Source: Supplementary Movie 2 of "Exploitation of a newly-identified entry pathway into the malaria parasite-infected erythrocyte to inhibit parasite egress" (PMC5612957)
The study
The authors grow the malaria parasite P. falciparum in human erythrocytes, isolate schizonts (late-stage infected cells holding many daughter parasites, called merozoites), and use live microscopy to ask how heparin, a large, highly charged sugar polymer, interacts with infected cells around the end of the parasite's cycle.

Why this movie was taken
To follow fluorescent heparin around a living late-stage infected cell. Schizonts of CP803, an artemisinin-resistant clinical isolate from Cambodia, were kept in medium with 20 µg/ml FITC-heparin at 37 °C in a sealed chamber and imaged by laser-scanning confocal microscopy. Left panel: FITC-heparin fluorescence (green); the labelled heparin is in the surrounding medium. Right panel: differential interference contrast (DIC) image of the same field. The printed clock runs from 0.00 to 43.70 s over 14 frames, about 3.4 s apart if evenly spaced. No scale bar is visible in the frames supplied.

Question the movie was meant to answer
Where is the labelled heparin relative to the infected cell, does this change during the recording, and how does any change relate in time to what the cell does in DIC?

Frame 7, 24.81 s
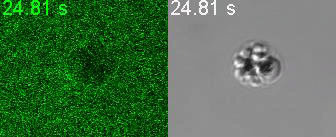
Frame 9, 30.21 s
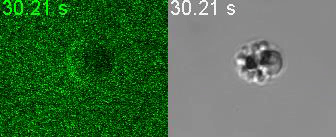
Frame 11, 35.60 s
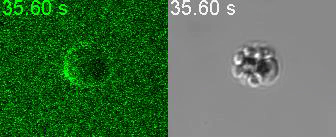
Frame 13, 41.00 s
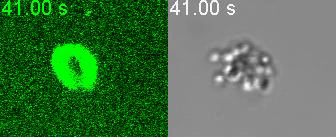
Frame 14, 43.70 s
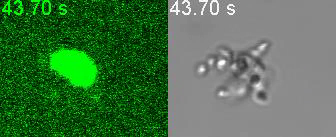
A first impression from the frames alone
Heparin capture jumps to detector saturation within one interval, with a very thick coat. Seen: the rim rises slowly to about twice the medium over roughly 16 s, then a wide band is saturated at 41.00 s, within 2.7 s. The labelled band is far thicker than the earlier arc. Inference: rupture exposes a large binding capacity that the leaky stage did not reach. Curling explains some thickness, but heparin could also condense with material released from the host cytosol or vacuole. Candidate partners are guesses: spectrin-linked proteins, basic exported proteins such as KAHRP under the membrane, or histidine-rich and vacuolar proteins. Optical blooming and saturation may exaggerate the width, so the captured amount is unknown.

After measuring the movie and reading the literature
Burst host membrane lights up with heparin
In the one malaria-infected red cell filmed bursting in fluorescent heparin, a faint one-sided rim became, between two frames 2.7 s apart, a broad over-exposed ring, most simply because heparin suddenly reached the inner face of the host membrane, which is already known to bind it.

Untestable first: one rupture in one cell was filmed with labelled heparin, it is clipped, and there is no membrane dye, z-stack or neutral-dye control. Neither the true amount of heparin nor the physical thickness of the coat can be measured.

What is seen. Heparin is excluded from the schizont, then gathers as a one-sided rim over about the last 16 s. Between 38.30 and 41.00 s the cell bursts and a wide ring appears. Pixels at or above 250 go from 20 to 810 while the medium stays near 80. Summed excess, roughly doubling per frame before, rises at least nine-fold; apparent width goes from about 5 to 17 px, about 1.5 µm. The jump is far beyond noise or a display change.

Is the coat thick? Probably, not certainly. With Gaussian blur only a real band fits the edge. But a thin ring about 17 times brighter than the clip level, with exponential optical tails, nearly reproduces width, edge and hole. I withdraw my earlier exclusion of that rival. The paper's harder-contrast print shows a similar width with lumps and gaps, which favours real extent.

What it means. The paper shows that the inner face of infected membranes binds heparin, that uninfected ghosts do not (n = 52), and that binding rises with parasites per cell (n = 80). Rupture removes the barrier, so a jump is expected. The first reader's 'capacity the leaky stage did not reach' must be narrowed to rate: E-64-arrested clusters label without rupture.

For the shape, egress is known to involve outward curling into a toroid, then eversion, in about 400 ms (PMC4233320). The ring then filled oval fits, and Fig 3D shows thickened edges at an opened host membrane, though the rest of that membrane stays thin. Curling here is inference, about even odds. Merozoite label may add: most DIC spots overlap the mass (11 of 13, then 8 of 13), and clear of it 0 of 2 and 2 of 5 are above background. There is no definite halo of condensed material, though one bin is slightly raised. DIC also defocuses at rupture. Two pigment bodies suggest double infection. No partner protein is tested.

The bright remnant recurs in Movie 3 (1 of 2 other movies), but long after egress. Fig 4C prints the jump, and the Discussion notes fast, intense binding. Only the step size and a reading of the ring's shape are added: sound, modest, essentially in the source paper.

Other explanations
1) Thin but very bright membrane line widened by clipping and optical tails: cannot be excluded from the movie (exponential-tail simulation fits). Against: lumps and internal dark strip in Fig 4C. About 25% as main cause of width; it does not remove the jump.
2) Condensation with released cytosolic or vacuolar material: not excluded, about 10%. Against: no diffuse halo. Mean 5-8 px out is 80.7 and 80.5 against 78.0 and 82.8 far away; 8-12 px out in frame 13 is 83.9 +- 1.2, slightly above, so a faint halo cannot be fully ruled out. Absence of a halo does not exclude material stuck to the membrane.
3) Heparin on merozoites inside the cluster: 11 of 13 DIC bright spots in frame 13 and 8 of 13 in frame 14 touch the green mass, so they cannot be separated. Clear of it, 0 of 2 (frame 13) and 2 of 5 (frame 14) exceed the background 99th percentile, maximum 131, with DIC defocused. A minor contribution is likely; about 10-15% as main source. In Fig 5B remnant is brighter than merozoites.
4) Focus shift: DIC sharpness falls from 41.3 to 32.3 and 30.5 at rupture, but 31.5 also occurs in frames 2-3. Part of the step may be geometry; unlikely alone, about 5%.
5) Named partners (KAHRP, spectrin-linked, histidine-rich): untested. The paper suggests MESA/PfEMP2 and CLAG3.

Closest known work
PMC5612957 (source, opened): same cell, same event, same target. Left as new: only the size and timing of the step and a reading of the ring shape.
PMC4233320 (opened): nearest other paper; reviews toroidal curling, buckling, eversion and vesiculation at egress in about 400 ms; no heparin. The original Abkarian study was not found by search.
PMC3564835 (opened): phalloidin labelling of infected-cell membrane; no heparin, no jump at rupture in passages read.
PMC4608996 (not opened, abstract only): processed MSP1 binds spectrin at egress.

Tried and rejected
Global gain change (medium constant). Depletion of medium (79-81 against 81-87, not distinguishable). My own claim that edge sharpness excludes optical widening: withdrawn after the exponential-tail simulation. True captured amount: not recoverable from clipped pixels. Per-merozoite labelling: too few clear, focused merozoites. First script failed on an import, rerun as a check.

